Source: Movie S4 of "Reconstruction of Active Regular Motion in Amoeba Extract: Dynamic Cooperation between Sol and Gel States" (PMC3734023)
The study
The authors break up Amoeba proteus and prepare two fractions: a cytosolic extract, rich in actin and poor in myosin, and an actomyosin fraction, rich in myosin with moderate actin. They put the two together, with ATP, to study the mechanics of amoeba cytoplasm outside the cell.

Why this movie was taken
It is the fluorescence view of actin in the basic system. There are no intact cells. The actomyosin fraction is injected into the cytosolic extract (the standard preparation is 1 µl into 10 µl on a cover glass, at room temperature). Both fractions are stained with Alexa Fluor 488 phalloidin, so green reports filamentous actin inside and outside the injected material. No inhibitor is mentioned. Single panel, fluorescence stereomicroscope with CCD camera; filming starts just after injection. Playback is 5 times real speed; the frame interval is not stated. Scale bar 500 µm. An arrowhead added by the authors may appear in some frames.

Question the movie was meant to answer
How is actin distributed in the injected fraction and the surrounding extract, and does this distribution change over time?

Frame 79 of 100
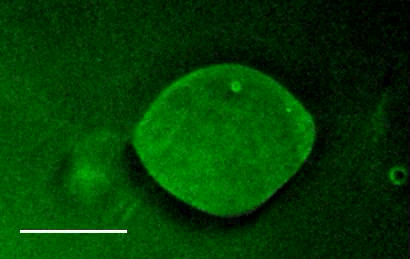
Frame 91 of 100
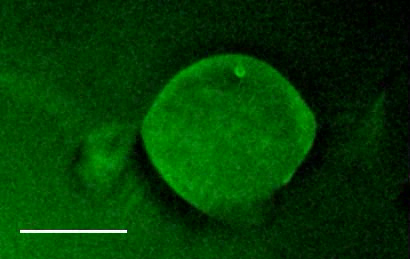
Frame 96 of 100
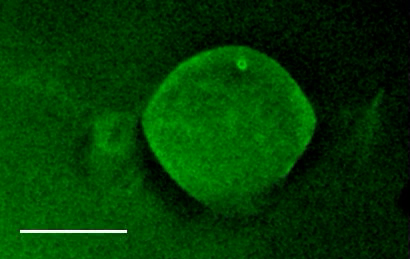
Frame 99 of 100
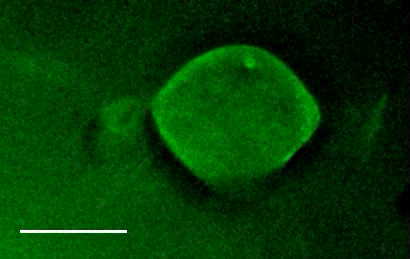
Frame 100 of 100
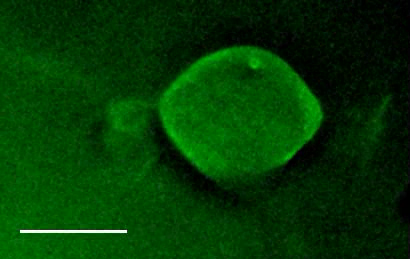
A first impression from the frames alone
One flank of a membrane-free gel opens locally and lets fainter F-actin-containing material bulge out. Seen: the flank has a sharp edge at frames 79-80. By frame 83 it is locally blurred, by frames 85-91 the blur has widened, and by frames 91-96 a dim bulge lies beyond the old outline beside a bright, step-like margin. The rest of the outline stays sharp, so a whole-field focus change does not explain it. The bulge fades by frame 100. Inference: a contractile F-actin-rich surface layer held pressure on softer contents and failed at its weakest point, as in a bleb but with no plasma membrane. If so, an actin gel alone can supply both the pressure vessel and the rupture. Local gel solation, or that flank tilting or lifting out of focus, would look similar.

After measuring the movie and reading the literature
Amoeba gel skin breaks and leaks; already reported
In a membrane-free mix of amoeba proteins, one stretch of the sharp edge of the contracting mass opens and dim material appears outside it, which is exactly what the authors mark with an arrowhead in their own figure.

What cannot be tested comes first: with no z-stack, tracer or inhibitor movie, the pressure, the tearing and the passage of contents through the gap are inferred for this specimen.

The mass is a drop of myosin-rich amoeba material in an actin-rich extract, with no membrane between them. It contracts, rounds up and gains a sharp edge. The first reader saw one flank then open and dim material bulge out. In the one actin-labelled event available, that is there. Edge contrast in the lower-right sector falls from 99 to 40 grey levels, 45 times its earlier frame-to-frame spread; the next sector also falls, a third dips weakly, and 9 of 12 hold or rise. The dark moat outside fills with a dim lobe. In the last four frames the bright core loses about 18% of its projected area. A focus change or the brightness step at frames 65-66 would not single out one flank.

Some measurements cut the other way. The lobe is only about as bright as distant extract, so extract creeping in is not excluded by this movie. The edge fades over several frames, and core area does not fall until after frame 96. An off-field disturbance removes the external ring at frames 87-89, so the core's later shift is not clean recoil.

Both companion movies opened, 2 of 2, show outgrowth more plainly. In S2 the edge is intact at frame 721, a lobe is out by 725, and it swells while the parent shrinks. In S3 this recurs and leaves bright-rimmed shells. These have no actin label, so they support outflow, not a torn actin layer.

The favoured reading is a contractile actomyosin skin that fails locally, like a bleb without a membrane. The paper adds micrographs of the dense skin, rising tension before effusion and inhibition by actin and myosin drugs. 'An actin gel alone' goes too far, since myosin and crude extract are needed.

None of this is new. Figure 1D shows this specimen with an arrowhead on this flank, and its legend says surface actin broke and contents effused. The Movie S4 legend, the main text and Figure S4 say the same. The one extra idea, that a weak rim forecasts the site, failed: that sector was the weakest in only 2 of 28 earlier frames. The nearest other paper, PMC12139798, reports cortex rupture under a lipid membrane. The observation is real, and the paper already reports it as a main result.

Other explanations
1. That flank tilts or lifts out of focus (about 5%). For: widefield, no z-stack, gradual blur. Against: a lobe fills the moat, core area later falls, and 2 of 2 other movies show plain outgrowth.
2. Local softening of the rim without mechanical tearing (about 5%; overlaps the favoured view). For: edge fades over several frames. Against: nothing decisive in the pixels; not separable here.
3. Surrounding extract fills the moat, with no outflow of contents (about 5%). For: lobe is about as bright as far extract and core area is not yet falling when the lobe appears. Against: the lobe is continuous with the opened edge, and in S2 and S3 the outgrowth is body-bright.
4. Whole-field focus or brightness change: rejected; 9 of 12 sectors keep or gain edge contrast and the brightness step is at frames 65-66.

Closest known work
PMC3734023 (source, opened): same specimen, site, event and explanation. Nothing is left as new.
PMC12139798 (opened at search passages): reconstituted actomyosin in liposomes; blebs start by cortex rupture or by detachment from the membrane. Same: contractile cortex ruptures locally. Differs: lipid membrane present.
PMC3989058 (not opened, abstract only): review of pressure-driven blebs in living cells; membrane present.
PMC7173961 and PMC7349012 (not opened, abstracts only): symmetry breaking in actomyosin droplets; oil interface, no effusion mentioned in the abstracts as shown.

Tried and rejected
Whole-field defocus, brightness step and saturation rejected as causes. Rim-brightness forecasting came out against (2 of 28 frames lowest). Brightness of the lobe does not distinguish contents from extract. Frame drift not cleanly measurable: the left blob moves towards the mass and the ring leaves at 87-89. The outline fit fails at frame 20 and cuts off the lobe after 83. In S2 the area threshold merged parent and lobe, so parent shrinkage there is by eye only. Four searches found nothing closer than the source.

